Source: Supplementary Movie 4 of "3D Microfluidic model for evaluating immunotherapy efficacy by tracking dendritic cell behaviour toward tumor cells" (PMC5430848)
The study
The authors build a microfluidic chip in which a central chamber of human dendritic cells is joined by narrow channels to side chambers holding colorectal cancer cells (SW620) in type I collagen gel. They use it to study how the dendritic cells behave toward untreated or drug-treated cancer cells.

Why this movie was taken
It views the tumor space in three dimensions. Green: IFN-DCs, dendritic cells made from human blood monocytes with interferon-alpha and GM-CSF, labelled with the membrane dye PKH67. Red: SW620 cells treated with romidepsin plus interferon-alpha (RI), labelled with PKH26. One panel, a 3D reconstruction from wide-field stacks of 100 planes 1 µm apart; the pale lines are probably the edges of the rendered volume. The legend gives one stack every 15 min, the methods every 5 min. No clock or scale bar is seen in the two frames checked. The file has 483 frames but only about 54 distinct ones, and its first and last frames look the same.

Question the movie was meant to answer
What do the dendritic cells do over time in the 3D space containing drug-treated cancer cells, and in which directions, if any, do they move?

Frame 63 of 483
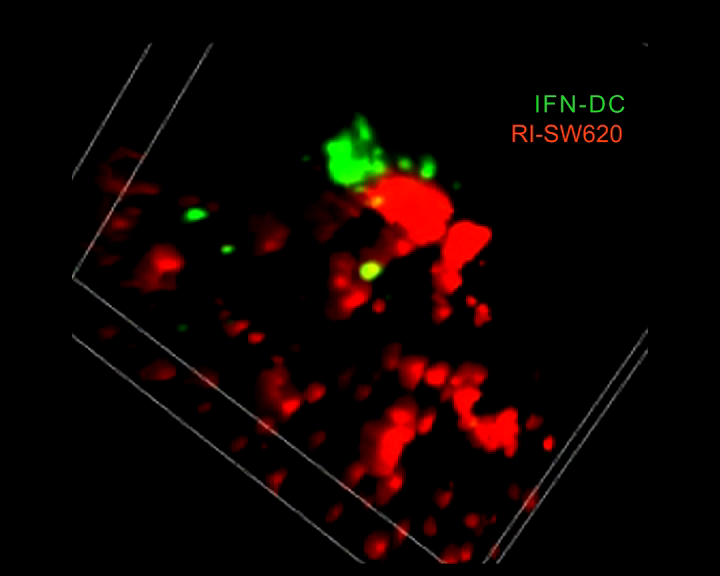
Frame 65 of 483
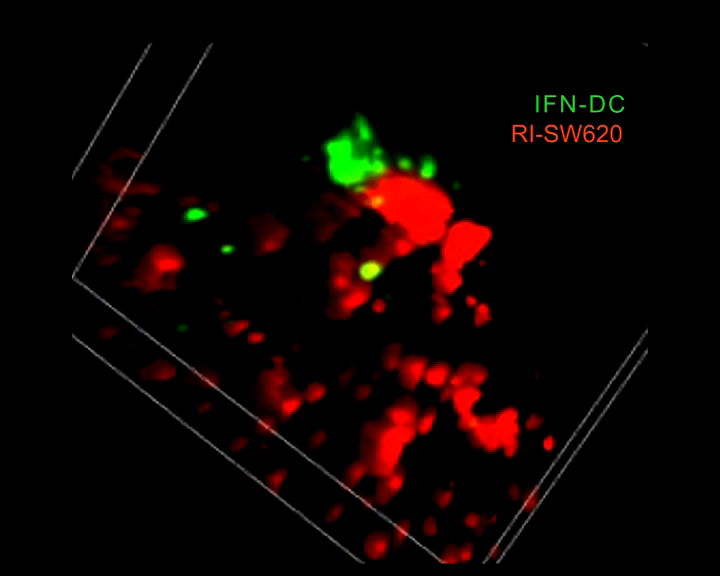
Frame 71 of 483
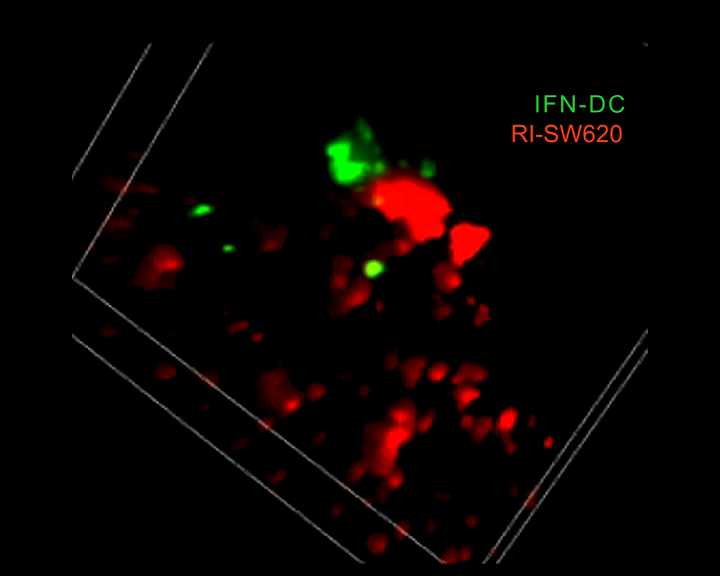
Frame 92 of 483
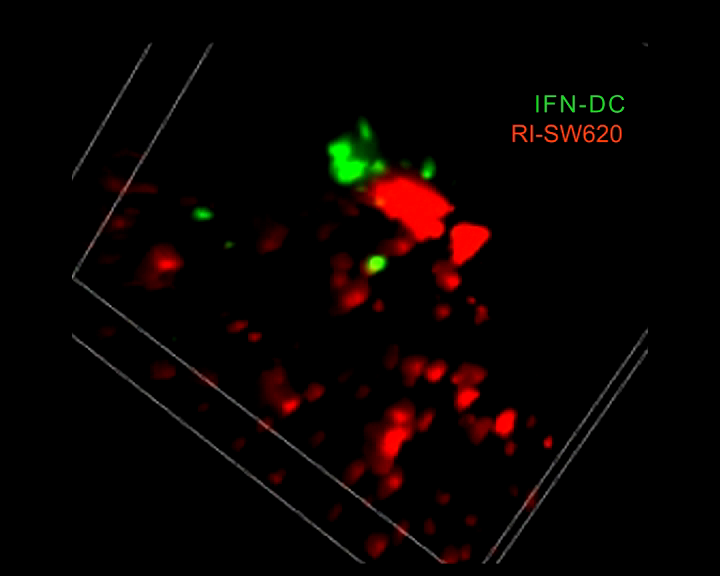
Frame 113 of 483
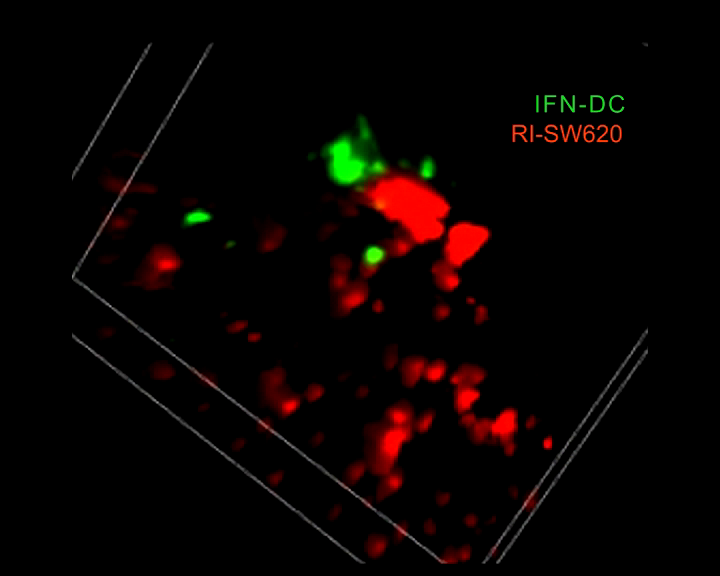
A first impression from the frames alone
IFN-DC leaves a persistent tumor body but appears to carry weak tumor dye for about two stacks, then loses it. Seen: PKH26 covers nearly the whole IFN-DC at 63. As the cell shifts away (92-113), a dim SW620 body stays behind, yet the displaced cell keeps a weak PKH26 component. That signal fades at 125-129 and is gone by 134-142. Known: dendritic cells can nibble membrane from living cells (trogocytosis), and PKH dyes can transfer on contact. Inference: a partial bite, an adhering fragment or dye exchange fits better than swallowing the whole body. Projection through another dim tumor cell remains a real alternative.

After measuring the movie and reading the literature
Dendritic cell briefly carries red tumour signal
In one of one such event, a dendritic cell sliding off a dim tumour body kept a weak red tumour signal for about two image stacks and lost it just as new red appeared beside it at the main tumour clump, but with one flattened view it is untested whether it carried a fragment or passed over another moving tumour object.

The deciding test, the depth of the red inside the dendritic cell, cannot be run: the movie is one flattened view. What follows is one event in one cell; the three loops are copies.

A dendritic cell sits against a dim body of drug-treated tumour, slides up to the main clump, then moves into empty gel. The reader saw weak tumour dye stay with it for about two stacks and then vanish. That is in the pixels, with one correction: the red cover at frame 63 is mostly tumour in the same line of sight (190 seen, 152 predicted).

At 106 the cell core has red 98, at a spot that has 38-62 before and 31-35 after. By 136 the cell has 7. I moved the cell's outline to 2,802 overlapping positions on red tissue. None shows so large a rise at 106; three, at two sites without a dendritic cell, match the two-state rise. The test was chosen after seeing the event. A cruder null puts the excess above the 95th but below the 99th percentile, and a peak search finds a few similar transients elsewhere.

It is not bleed-through: the same saturated cell later has no red, and the large green clump has median red 0. Nor is it compression: a simulated pure green cell reads 4-11.

The reader missed a matching change. As the cell loses its red, red appears beside it at the clump, in a spot nearly black for three states, and stays. It is the only persistent onset in the field at that step, though the spot was also red at 55-65 under brighter display.

A fragment carried and then released fits (about 50%). A dim tumour object shifting by itself while the cell passed over it remains nearly as likely (about 38%). Dye exchange into the cell's own membrane fits poorly, because the red goes so soon. Bite, adhesion and swallowing are not separated, and whether the new red is the same material is untested.

Movie 5, the only other movie opened, does not repeat it: red falls from R/G 0.35 at contact to the pre-contact 0.11.

The paper shows whole-body phagocytosis and red-loaded cells, but none of the figures opened or the supplement shows this. The nearest work has mouse dendritic cells acquiring loosely attached membrane fragments from dead neighbours. What remains new is only the live timing of one possible gain and loss.

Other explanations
1. Line-of-sight overlap with a dim tumour object that shifted by itself (about 38%). For: a dim strip joins the lower body to the upper spot; red objects elsewhere also change; two sites match without a cell. Against: it must move in step with the cell twice; onset beside the cell is unique in the field.
2. PKH26 exchanged into the cell's own membrane (about 4%). Against: such dye should persist (established knowledge), yet red reaches the floor in 1-2 states.
3. Uptake followed by rapid loss of the dye signal (about 4%). Against: stable lipid dye (established knowledge), 5-30 min.
4. Bleed-through, compression or display scaling (about 4%). Against: same saturated cell reads 7 at 136-156; large green clump has median red 0 at 75-156; simulated pure green cell reads 4-11 and one over static red 36-48, not 98.

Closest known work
Nearest: PMC11046299 (passages opened). Mouse dendritic cells take MHC-I-bearing membrane fragments from dead neighbours within about 10 min, contact-dependent, attached to the surface and strippable by acid. Same: loosely attached fragment from dying cells. Differs: mouse, flow cytometry, no single-cell loss followed.
PMC9549722 (review, passages opened): describes Das Mohapatra 2020, mouse CD8a+ dendritic cells taking PKH26 but not CFSE from live tumour cells. Same dye and nibbling idea; population data.
PMC1863425 (passages opened): human monocyte-derived dendritic cells, PKH26/PKH67, 70% double-positive at 37 C and 6% at 4 C. Same dye pair, no time-lapse.
PMC5430848 (source): whole-body phagocytosis and red-loaded cells.
PMC8850298, PMC4283639, PMC8151334: abstracts only, reviews.
Left as new: only the live timing of one cell's gain and loss, if the carriage is real.

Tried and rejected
Bleed-through and compression: rejected. Loops as replicates: copies. Whole-field jump at 122: shift at most 0.1 px. Red cover at 63 as uptake: predicted by static red. Shrinking dim body as proof of a bite: unusable, reference objects fade too. Upper-left dendritic cell as a second example (red 38-53, then 8-17): it lies between two red bodies, overlap suffices. Movie 5 as a repeat: negative.

